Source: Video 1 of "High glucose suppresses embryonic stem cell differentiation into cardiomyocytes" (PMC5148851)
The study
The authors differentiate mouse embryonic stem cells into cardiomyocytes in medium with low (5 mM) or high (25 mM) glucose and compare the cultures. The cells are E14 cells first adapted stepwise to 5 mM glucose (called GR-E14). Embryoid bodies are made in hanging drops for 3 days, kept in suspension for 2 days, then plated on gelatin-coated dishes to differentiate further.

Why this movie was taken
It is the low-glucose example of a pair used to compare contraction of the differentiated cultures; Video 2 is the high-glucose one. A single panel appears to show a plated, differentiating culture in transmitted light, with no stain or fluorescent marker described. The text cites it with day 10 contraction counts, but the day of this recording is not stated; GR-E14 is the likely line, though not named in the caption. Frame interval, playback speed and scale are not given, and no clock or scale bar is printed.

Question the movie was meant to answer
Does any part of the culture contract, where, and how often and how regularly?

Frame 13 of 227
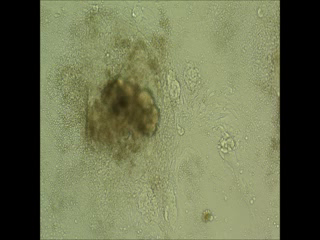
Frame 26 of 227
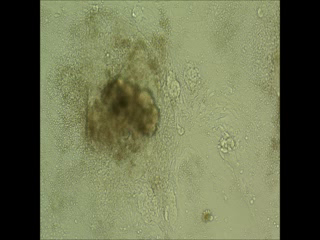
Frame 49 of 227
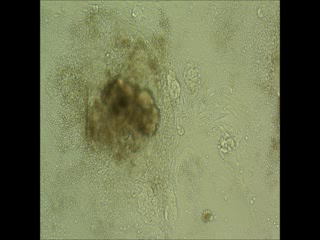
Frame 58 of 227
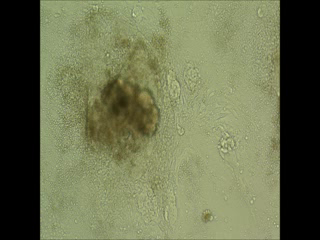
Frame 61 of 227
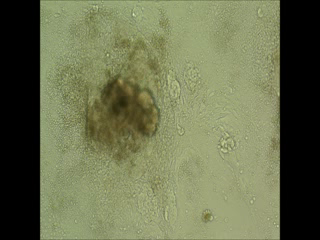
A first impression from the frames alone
Follower cluster shows a Wenckebach-like pattern: longer delay before a dropped beat, shorter delay after it. From the noted beat times, the cluster answers the oval patch on cycles 1, 3, 4 and 6 and skips 2 and 5. Its delays are about 16 frames (next cycle dropped), 8 at onset or 11 at peak (first beat after a drop), 13 (next cycle dropped) and 11 (first beat after a drop). Both delays before a drop exceed both delays after one. The order respond, respond, drop in cycles 3 to 5 is what a 3:2 block would give. Progressive delay and then failure is a known property of weakly coupled or slowly recovering cardiac tissue. Random block or an independent pacemaker does not specifically predict it. The earlier notes report skipped beats but do not connect them with the delays. The limits are severe: there are only four beats, some times mark onset and others peak, and the picture content updates only every two to three frames, so 13 against 11 is not a secure difference.

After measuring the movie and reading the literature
Beating heart-cell patch skips beats after slow replies
In one short movie of heart cells grown from mouse stem cells, one patch answers only 4 of 6 beats of a neighbouring patch, and both replies before a skip were slower than both replies after one; this resembles a known heart rhythm (Wenckebach), but four replies are too few to prove it.

One cluster, in one movie, with four replies: that is the whole basis, and the tests that would settle the mechanism (longer recording, pacing, voltage or calcium dye) cannot be run here.

Several patches beat in this low-glucose culture. An oval patch below the dark core beats six times, with onsets at frames 10, 50, 91, 134, 174 and 215; a small patch to its right follows it six of six times, about 2-5 frames later. An elongated cluster beside the core answers four of six times, at 26, 102, 147 and 226, skipping cycles 2 and 5. In the skipped cycles no movement of the cluster's beat shape is seen, although a slight change above background in cycle 2 cannot be fully dismissed.

The first reader saw slower replies before a skip than after one, but mixed onset and peak times. With one threshold the delays are 16, 11, 13 and 11 frames: two of two before a skip exceed two of two after one, at every threshold from 10 to 70%. The order is nevertheless fragile. The picture refreshes about every 2.8 frames; the order survives timing error in 79% of draws from the oval but 66% from the right patch, where it is lost at some thresholds. Random skips and delays give it in 23%.

The cluster does not look independent: so narrow a spread of delays arose in under 0.5% of independent-clock simulations. It behaves as if it needs time to recover. With 24 or 27 frames of rest it was silent; with 32 it answered late; with 65 and 68 it answered sooner, five of five testable cycles. That test was chosen after seeing the data, and its conditional chance is about one in nine. Simple models favoured recovery with growing delay over plain failure by about 2.5 to 1, over an entrained pacemaker by about 4 to 1 and over random skipping by about 23 to 1, ratios that depend on my parameter ranges and do not decide the matter. The answered short-rest cycle also followed the longest oval interval. Electrical drive, its direction and refractoriness are untested.

Video 2 has one patch and two beats, so it cannot test this. The paper reports mean frequency only in the passages and figures opened. The nearest known result is intermittent entrainment of human stem-cell heart tissue on rabbit heart, with a Wenckebach-like episode; only the setting here would be new. It is a plausible, unproven new case of a familiar behaviour.

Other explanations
1. Plain rate-dependent failure without progressive delay, 20% (inside the broad 70%). For: longest oval interval precedes the answered short-rest cycle; 81 of 60,000 model matches. Against: fewer than the 206 with delay; does not explain slower replies before skips.
2. Entrained weak pacemaker in the cluster, 20% (inside the 70%). For: N:M locking with skipped responses is shown in paced iPSC heart spheroids (PMC12900431); delay of a quarter to two fifths of a cycle is long for conduction over about 100 pixels (inference; no scale or clock). Against: 49 of 60,000 model matches; not excluded.
3. Random block with variable delay, 12%. For: order arises by chance in 23%. Against: 9 of 60,000 model matches.
4. Hidden common source or other paths, 13%. For: a top focus beats once, 6-9 frames after the cluster's third beat, and the thin edge beside the oval also misses 1 of 6 cycles (cycle 5). Not excluded.
5. Independent pacemaker, 5%. Against: under 0.5% of simulations.
Separately, timing or compression artefact: about 20% that the delay order (not the skips) is produced by frame refresh; survives jitter in 79% (oval) or 66% (right focus) of draws. Skips themselves as artefact: under 2%.

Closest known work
Nearest, opened by passages: PMC12477673, human iPSC engineered heart tissue on rabbit myocardium: intermittent entrainment at 2:1 to 4:1 with near-constant delays, and in at least one preparation a 'Wenckebach-like phenomenon of progressively increasing coupling delay' that did not reach significance. Same: stem-cell heart tissue following a neighbour with skips and changing delay. Differs: graft on a host heart, calcium and ECG timing, no evidence of gap junctions. Left as new: only the setting, spontaneous patches within one mouse ES-cell outgrowth seen in transmitted light.
PMC12900431 (opened): light-paced human iPSC spheroids show N:M locking explained by phase resetting. Same: skipped responses to a periodic drive. Differs: imposed pacing.
PMC3123623 (opened by passages): heart-cell networks joined by fibroblasts show longer delays and intermittent loss and recovery of synchrony. Differs: on-chip geometry.
PMC4585316 (opened by passages): slow conduction in mouse ES-derived strands, no conduction block observed; counts mildly against easy block in such cells.
PMC5339708, PMC8633008, PMC4452796 (keyword passages only): no dropped responses in those passages. PMC8178324 not opened.

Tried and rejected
Onset-versus-peak confusion: rejected, order holds with one threshold. Compression refresh as cause of the beats or skips: rejected. Hidden small reply in skipped cycles: no beat-shaped reply; slight non-beat-shaped excess over background in cycle 2. Right focus as reference: order weaker, lost at 50-60%. Independent clock: poor fit. Random skipping: poor but not excluded. Model comparison did not decide between progressive delay, plain failure and entrainment. Video 2 as repeat or control: impossible, one patch. Literature searches (titles and abstracts only) gave no direct match in ES-cell outgrowths, which does not prove absence.

